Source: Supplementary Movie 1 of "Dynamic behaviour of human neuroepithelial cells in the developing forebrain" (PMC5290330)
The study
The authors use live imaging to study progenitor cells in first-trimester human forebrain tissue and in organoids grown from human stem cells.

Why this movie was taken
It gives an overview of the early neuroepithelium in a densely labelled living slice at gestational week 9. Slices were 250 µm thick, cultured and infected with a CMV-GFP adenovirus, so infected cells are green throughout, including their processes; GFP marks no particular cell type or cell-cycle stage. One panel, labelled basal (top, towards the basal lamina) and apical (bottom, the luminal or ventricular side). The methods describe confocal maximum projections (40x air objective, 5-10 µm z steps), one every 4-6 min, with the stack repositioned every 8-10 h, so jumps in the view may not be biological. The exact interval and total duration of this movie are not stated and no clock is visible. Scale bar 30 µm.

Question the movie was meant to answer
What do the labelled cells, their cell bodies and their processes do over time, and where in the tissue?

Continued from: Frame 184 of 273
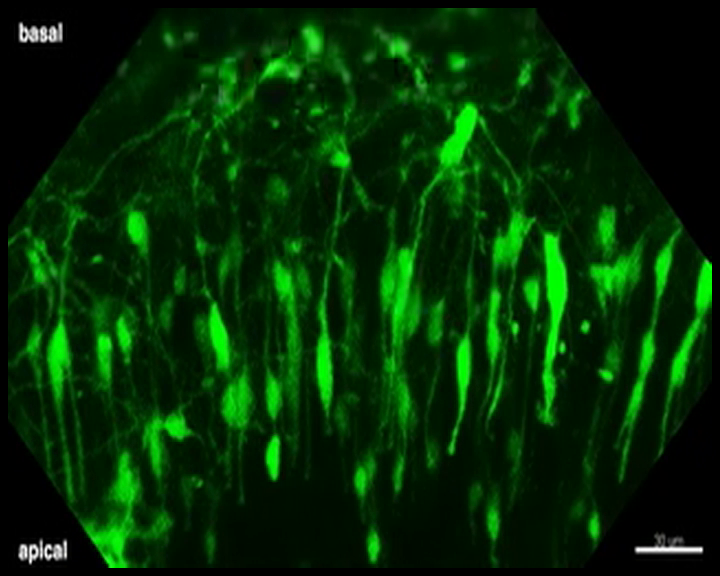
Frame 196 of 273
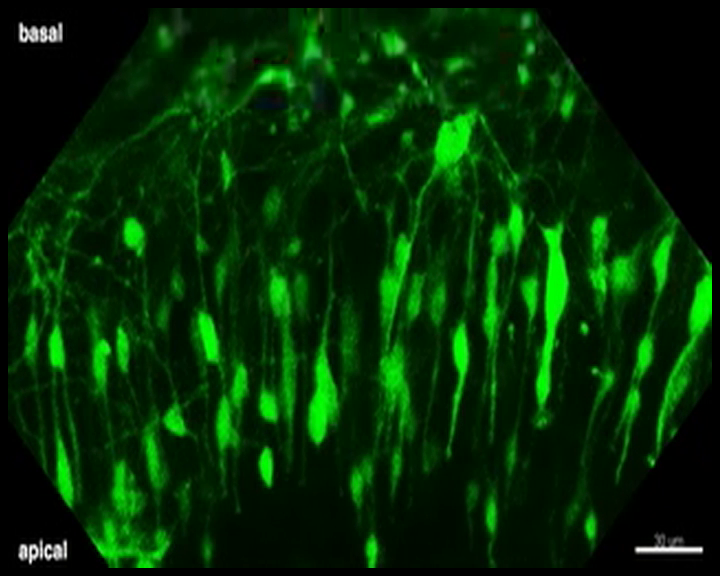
The long-run progenitor now gives the clearest division so far, and visibly dismantles its basal process first. The cell holds its depth, while its fibre loses contact with the small basal swelling, ends in a free tip, then shrinks within about two frames to a beaded stub as the soma rounds. One frame after the sphere forms there are two touching spheres, obliquely arranged near the apical process tips, about 15 µm below the starting depth; they then re-elongate and overlap.

A thin basal fibre is visible again by the end, after about five frames without one, so a daughter may be regrowing one, though a strand too fine to see could have persisted and refilled. This completes a likely G2 descent, mitosis and daughter re-extension, and repeats the fibre loss and return of the earlier dividing cells. The scaffold I called intact during migration need not stay so at division.

Near the opposite flank to the bright cell, a soma descends about 35-40 µm as an overlapping one stays behind. The oval basal cell reverses its rod shape into a broad body, so its squeeze did not become lasting translocation.

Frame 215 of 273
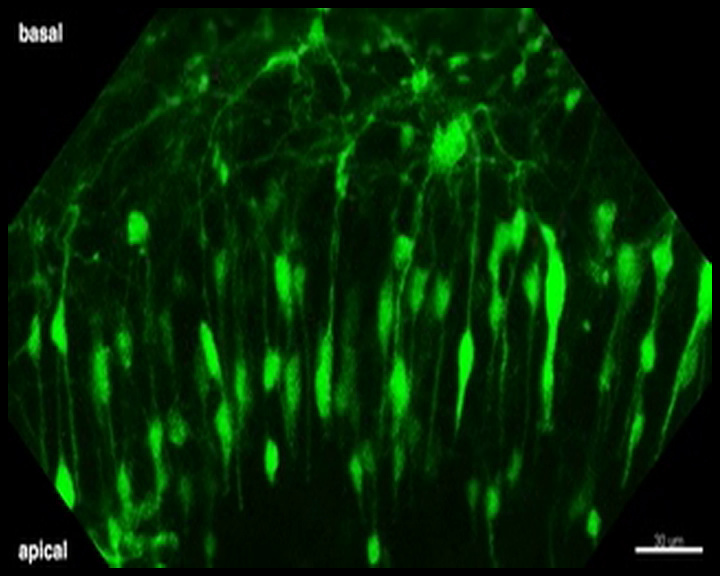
The division seen in the last interval is followed by rebuilding of a basal process, which supports the idea that a daughter was regrowing one. The elongated soma left at that site fills its thin fibre within a few frames. The fibre's lumpy, flared tip pauses, then advances about 15-20 µm and bends into the basal fibre meshwork. The soma slims and shifts roughly 5 µm basally, as expected of a daughter beginning its return from mitosis. The tip resembles a growth cone, probably driven by actin and microtubule extension, though it might join or refill an older strand, and a young neuron could also send out such a process. The second daughter cannot be followed.

At the flank away from the bright cell, a fine branched mesh disappears while a neighbouring soma shows a clearer, hook-tipped basal fibre and moves slightly basally. The oval basal cell stays in place, frays at its apical edge and thins its apical process, without translocating. The bright cell's forked basal end becomes one curved taper, still without division.

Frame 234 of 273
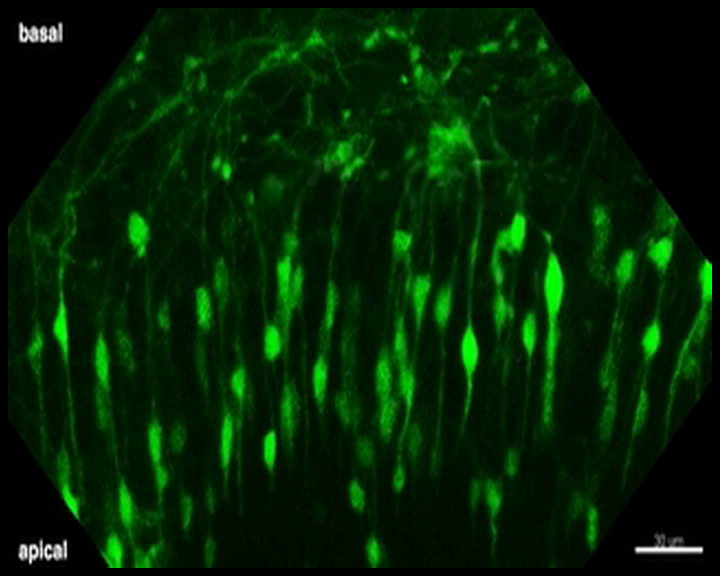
Another progenitor probably divides near the ventricle, with its two lobes side by side. A mid-depth soma swells, drops about 15 µm within two to three frames, becomes a round body and gives way to two touching round lobes one frame later. They soon vanish from that depth, and elongated bodies appear basal to it, as expected of daughters re-extending. Side-by-side lobes would suggest cleavage roughly perpendicular to the ventricular surface, but neighbours overlap here and chromosomes are unlabelled.

The cell that regrew its basal fibre splits into two stacked bodies: a slim one moves about 20 µm basally along the fibre, while a compact one stays behind. I had said the second daughter could not be followed; these may be the two sisters, overlapping until now. The fibre's flared tip remodels into a ragged, branched tuft.

At the flank away from the bright cell, an apical soma rounds, turns briefly two-lobed, then narrows, probably another mitosis. The bright cell compacts into a spindle and thins both processes without dividing, and the oval basal cell frays further.

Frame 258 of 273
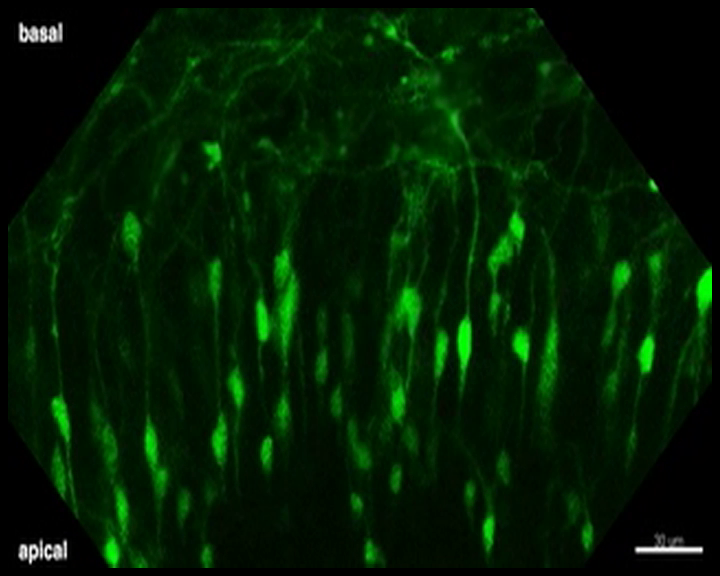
Fast apical soma movement dominates again, again fitting G2 interkinetic migration. Toward one flank, the cell with the hook-tipped basal fibre holds its depth, then stretches and drops about 25 µm, mostly mid-interval, while the fibre stays in place, and a neighbour deeper in the same flank drops nearly 30 µm at about the same time. Near the opposite flank, the bright cell empties its basal part into its thick apical process, shifting its bulk about 20 µm and leaving a tapered basal fibre. This is its first long apical shift, and it dims as it goes. Nearby somata hold depth, so this is not a shift of the whole view. Close to the ventricle on the bright cell's side, a dim soma drops, rounds and shows two lobes for a few frames before fading, possibly a division; none of the longer-range movers visibly divides.

The regrown basal fibre above the probable sisters breaks into beads within a few frames and then disappears with its tuft, while the slim body fragments and fades. The field dims only gradually, so this is a local change: degeneration, retraction or loss from the imaged depth. The regrowth was therefore probably not stable.

Basally, the dense fibre patch loosens, and a fibre running parallel to the surface becomes traceable farther toward the flank, perhaps an extending neurite or an existing one entering the imaged depth.

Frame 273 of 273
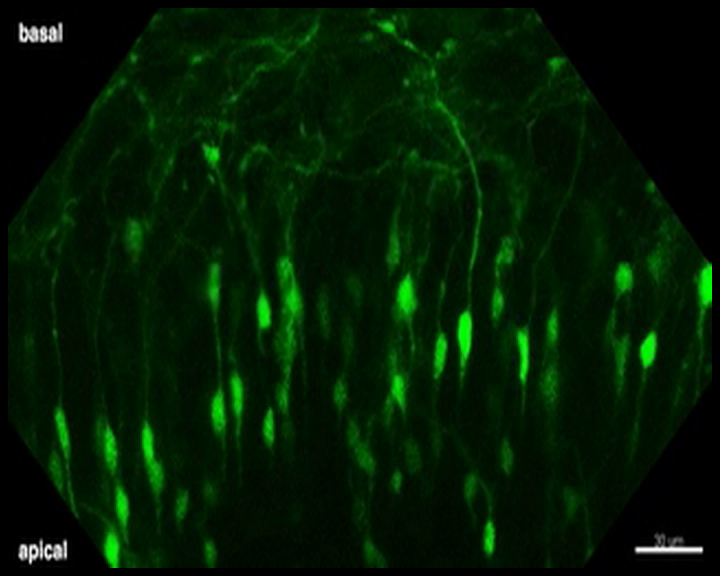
At the end of the movie, somata are still travelling in both directions along extended processes, so migration continues out of phase. A compact mid-depth soma beside the bright cell holds its depth, then stretches late into a slender rod, shifting its bulk apically by only about 5 µm. A thin basal fibre now appears to reach it, which would make it bipolar and perhaps early in a G2-like descent. Toward the opposite flank, a deeper soma moves steadily basally by about 9 µm along its fibre, consistent with the slower return migration. The brightest basal somata largely hold depth, and no clear division occurs.

The irregular basal body near the bright cell shrinks and fades late while a smaller body below persists; contents may have moved apically, or the cell left the imaged depth.

Basally, the surface-parallel fibre breaks into beads and is lost toward the flank, weakening my suggestion of stable neurite extension. The labelled tissue has been dimming gradually, so fading alone is weak evidence of retraction, but beading is a real change in the fibre.

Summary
Progenitors of the week 9 human forebrain wall form a pseudostratified neuroepithelium. They keep processes spanning depth while their somata, and presumably nuclei, shuttle along them. Somata moved both ways throughout, out of phase between cells. Apical moves were often abrupt, about 15-45 µm, several after a pause (frames 1-27, 50-67, 80-93, 107-121, 156-172, 184-196, 234-258). Basal moves were mostly shorter, about 5-20 µm, and usually slower, which fits interkinetic nuclear migration. Rounding and probable division occurred near the apical process tips (frames 32-36, 92-96, 110-115, 142-172, 191-196, 222-226), typically a sphere followed within about a frame by two touching lobes. Three of these cells lost their visible basal fibre while rounded and had one again a few frames later (32-38, 109-118, 190-197); the arrowed cell's faint fibre seemed to persist. The fibre regrown after the last of the three beaded and was lost by 258. Other cells remodelled reversibly without dividing. Frame 141 is a blank recording, not a tissue response, and the field dims gradually from about frame 190. By frame 273 compact spindles and long basal fibres remained, and migration continued. If the 4-6 min interval applies, the movie spans roughly 18-27 h; only frame numbers are certain.

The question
The movie answers it partly. It shows clearly that cell bodies translocate in both directions while many apical tips hold their depth (frames 50-93, 156-184, 234-273). It shows probable mitosis near the apical tips, best in frames 191-196 and supported by 32-36, 109-115 and 142-172, and basal return of probable daughters (113-121, 163-184, 196-234). Basal processes are not fixed: they can vanish at rounding and return (32-38, 109-118, 190-197), or bead and disappear (240-250). It does not establish cell identity, cell-cycle phase or lasting daughter fates: GFP marks no cell type, chromosomes are unlabelled, and dense cells overlap in projection. Some somata could be translocating neurons, and fibres may leave the imaged depth.

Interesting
First, basal fibres disappeared during probable mitosis in three cells and reappeared, whereas the arrowed cell's fibre stayed traceable. Progenitors at this stage may dismantle their basal process to divide, perhaps with exceptions. Captions of two companion movies from the same study say that neuroepithelial cells retract the process during mitosis while a radial glial cell keeps it. I am fairly confident of the visible loss, less so that no thin strand remains, and least sure that the arrowed fibre belongs to that cell. Sparse membrane and histone labelling with finer z steps would test this.

Second, the bright cell moved its contents through a narrow neck and back without visible division (frames 121-184), and the oval cell entered and left its basal process (172-196). Soma displacement may therefore not always be tied to the cell cycle. I am fairly sure of the reversibility, but not its cause. A nuclear marker with a FUCCI reporter, plus myosin or dynein inhibition, would test this.

Third, apical runs started abruptly whereas basal returns were mostly gradual, suggesting active apical transport and perhaps passive return. In zebrafish retina, too, only brief apical moves before mitosis are directed and the rest is stochastic, with actomyosin as the main driver (PMC2791877). Confidence is moderate, because the sample here is small and selected. Tracking many nuclei at known intervals, then blocking motors or S-phase entry, would test it.

